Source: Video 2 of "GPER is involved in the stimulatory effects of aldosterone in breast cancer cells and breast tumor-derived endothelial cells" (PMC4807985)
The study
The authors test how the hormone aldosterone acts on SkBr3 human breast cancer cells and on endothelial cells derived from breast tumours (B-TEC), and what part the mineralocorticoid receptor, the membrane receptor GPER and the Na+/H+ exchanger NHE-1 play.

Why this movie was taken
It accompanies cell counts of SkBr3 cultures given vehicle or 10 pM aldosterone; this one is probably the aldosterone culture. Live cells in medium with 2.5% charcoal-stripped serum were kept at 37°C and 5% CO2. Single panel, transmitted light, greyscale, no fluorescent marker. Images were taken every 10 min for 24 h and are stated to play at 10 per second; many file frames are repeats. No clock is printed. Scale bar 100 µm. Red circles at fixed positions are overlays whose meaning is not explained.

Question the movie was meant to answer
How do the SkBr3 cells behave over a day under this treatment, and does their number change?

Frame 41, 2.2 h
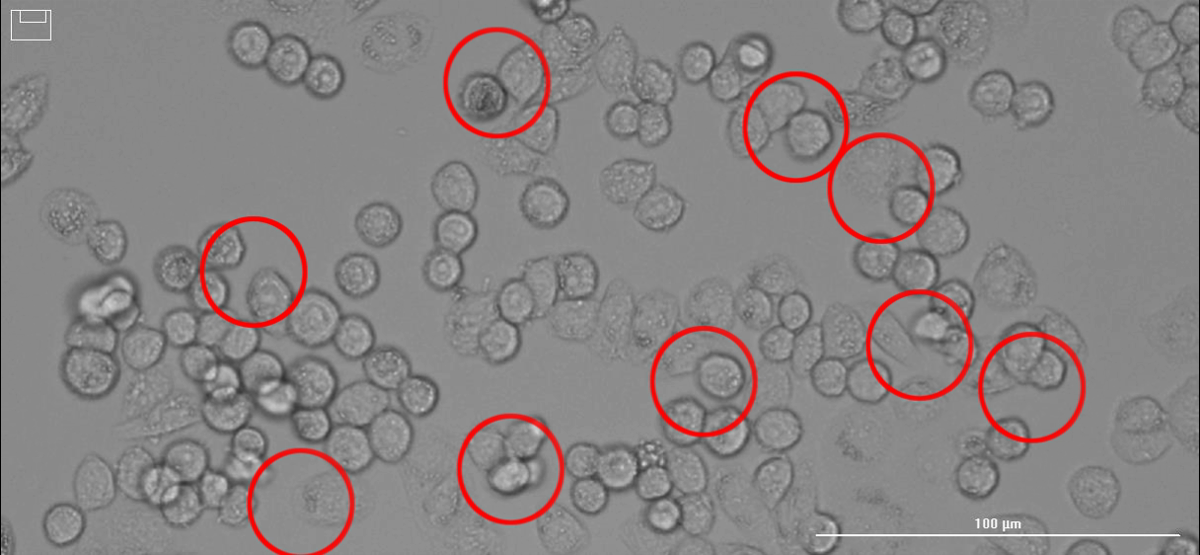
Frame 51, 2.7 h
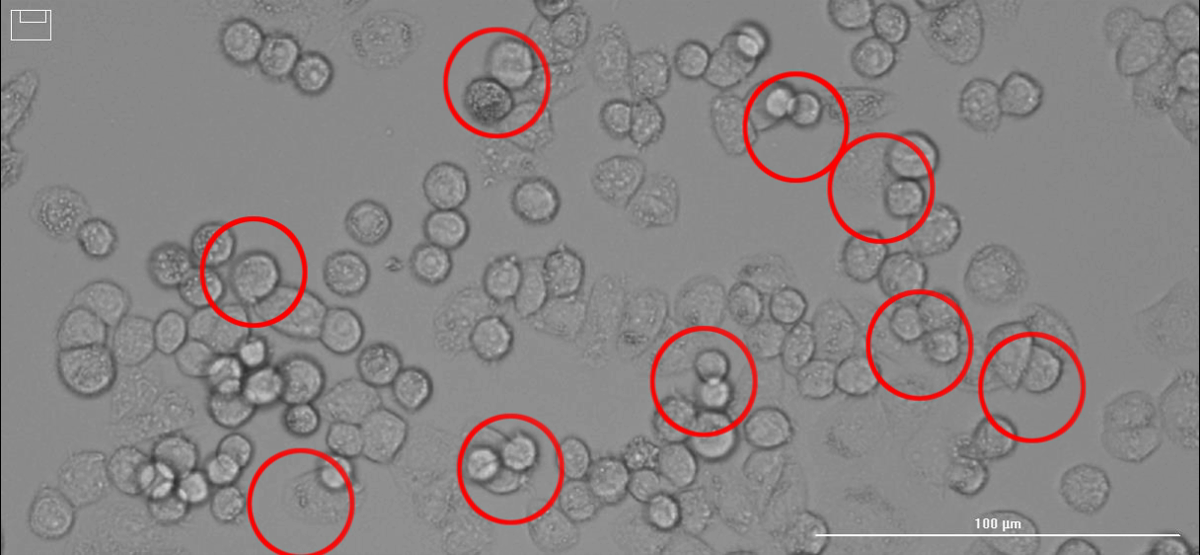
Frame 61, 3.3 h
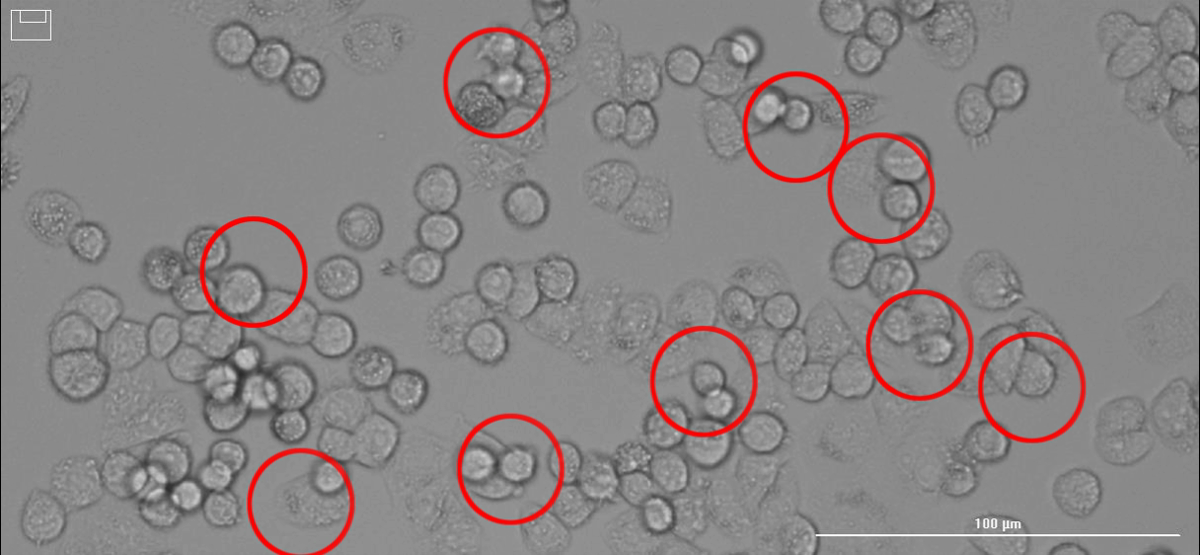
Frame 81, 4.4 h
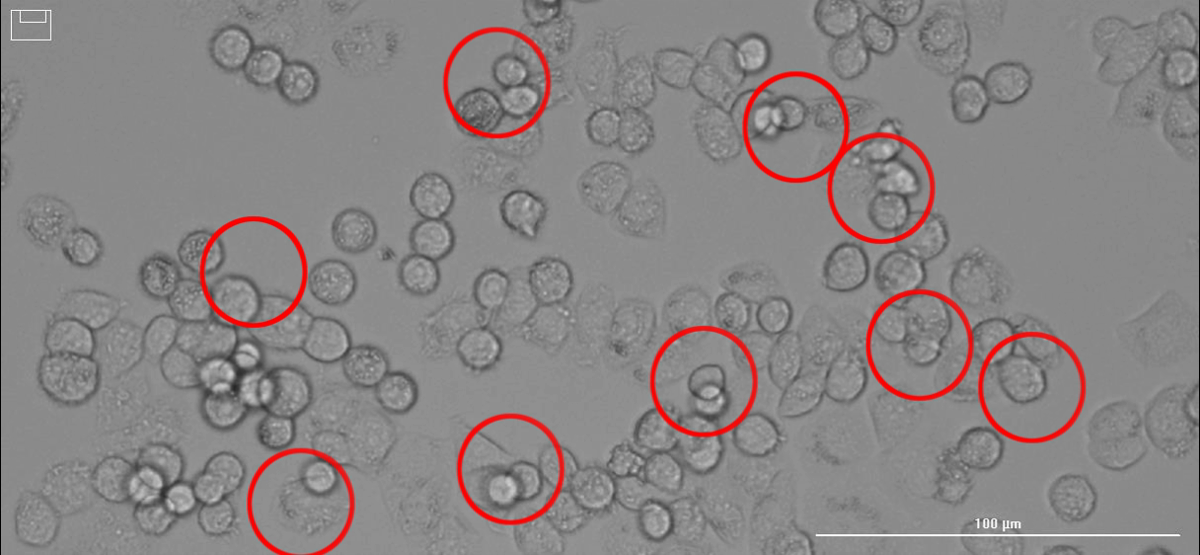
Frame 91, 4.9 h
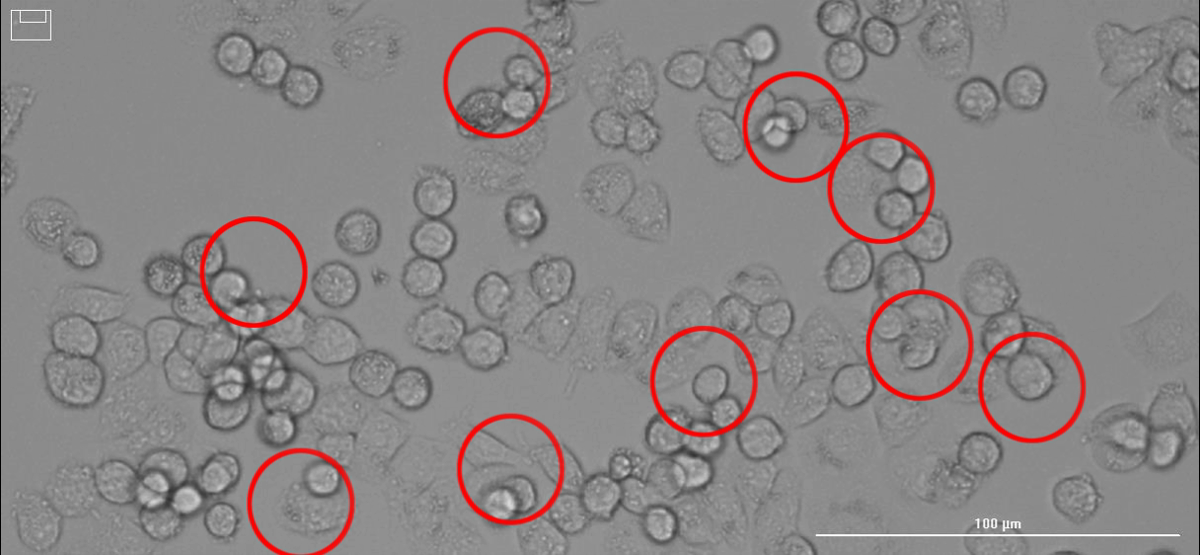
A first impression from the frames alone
One image step (2.2 to 2.7 h) changes the culture more than the preceding steps together. Seen: from 0 to 2.2 h the left cluster keeps nearly the same cells and shapes, and the left-circle cell stays tapered. In the very next image that cell is a sphere, a large round neighbour has flattened, thin polygonal cells replace round outlines at the cluster's left, the bright folded mass is gone, and several circles hold new pairs. From 2.7 to 3.3 h the field is again mostly continuous. Inference: either images or real time are missing here, or the culture was disturbed (handling, medium or hormone addition), giving a common step in adhesion. The apparent burst of five divisions in this step could then be partly a sampling effect. Daughters that are still round at 2.7 h argue against a very long gap, although daughters here respread slowly.

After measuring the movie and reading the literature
Movie probably skips time near its start
A sudden change across the field near the start of this breast cancer cell movie is probably several missing pictures, because two cells finish dividing in one picture step when three cells elsewhere needed three or four.

Dividing cells carry their own clock, and here it suggests that the movie skips. In 3 of 3 divisions followed through ordinary steps, a round, uncleaved cell needed three or four images to furrow, bleb and settle as two smooth daughters. Between frames 41 and 51, a single image step, two cells do all of this and a third acquires a metaphase plate. The left cluster is remodelled too: a tapered cell becomes a sphere, neighbours flatten and the bright folded mass disappears.

The decisive test, original timestamps, cannot be run, so a gap is an inference; its cause is untested. I put it at 0.85.

The observation itself is confirmed. The file holds 45 distinct images. After drift correction this step ranks first of 44 by whole-field correlation, local matching and contrast pattern, and it exceeds the four preceding steps together (36% of patches lost against 24%). It is not unique: 141->151 is almost as low by whole-field correlation, and 81->91 follows. Those may be smaller gaps, but I found no skipped division stage in either.

The change is as large as between ordinary images about four apart by correlation and local matching, six by contrast. Some measurements do not single it out: displacement is fifth, and in an empty patch brightness rises as much at an ordinary step. Contrast loss lies just above the lag-4 range, so a disturbance during the gap is not excluded. A disturbance alone fits poorly: focus is unchanged, cells round up and flatten in the same step, and treatment preceded imaging.

For reading the movie, the apparent burst of divisions is at least partly several intervals compressed into one; two of the five were already under way at frame 41. The nominal 24 h clock is doubtful. One fully staged cell stays rounded for eight images: over four hours at 33 min each, about 80 min at 10 min. Published times in HeLa and MIA PaCa-2 are 50 to 60 min. I found none for SkBr3, so a span of 8 to 10 h is only suggested.

None of the three other movies shows a demonstrated equivalent, but the SkBr3 companion changes too little for the test to see one. It has 40 images, not the roughly 145 implied. The passages read mention no gap; Figure 7 rests on separate five-day counts. This is an acquisition or assembly artefact: a caution against measuring rates from this file, not new biology.

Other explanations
(a) Disturbance (medium or hormone addition) at normal spacing: about 6%. For: flattening cells, brightness rise, contrast loss just above lag-4 range. Against: 2 divisions completed in one step, opposite shape changes, unchanged focus, Methods say wells were treated before transfer to the stage. (b) Gap together with a disturbance or restart: about 8% (inside the 0.85); not excluded, no direct evidence. (c) Genuine synchronous burst at normal spacing, including an aldosterone effect: about 3%; the missing stages in 2 cells speak against it; untestable against the companion because treatment labels are inferred. (d) Chance extreme of ordinary variation: about 4%; 141->151 is nearly as extreme by whole-field correlation, but the mitotic clock and the other two measures agree on 41->51. (e) Drift, focus or compression artefact: about 2%; change survives drift-corrected local matching and is visible by eye.

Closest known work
Nearest opened: PMC3180452 (passages): HeLa mitosis, median 52 min; image interval alters measured mitotic duration. Same: sampling biases division timing. Differs: deliberate, regular subsampling in labelled HeLa cells. PMC6414815 (opened, passages): phase-contrast mitosis 51 min (MIA PaCa-2) and 58 min (HeLa); used as outside clock, no missing images. PMC4807985 (opened, source): states regular sampling, no gap. PMC6494897 (not opened, search abstract only): temporal resolution affects motility measures. Left as new: only that this particular file probably has an unreported gap; a fact about the file, not biology. No SkBr3 mitosis duration was found.

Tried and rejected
First registration was biased by fixed overlay masks and exaggerated the outlier (r 0.10); replaced. One masked version gave no output. Early B-TEC other4 outliers came from the search limit and double counting and vanished with a wider search. Brightness as an independent clock: downgraded, since ordinary steps show similar rises. Displacement: does not single out this step. Focus change: none. Hidden intermediate images: none. Literature searches for SkBr3 mitosis time and for dropped-image precedents gave nothing direct. Not run: timestamps (unavailable); blind staging of every mitosis in the field.

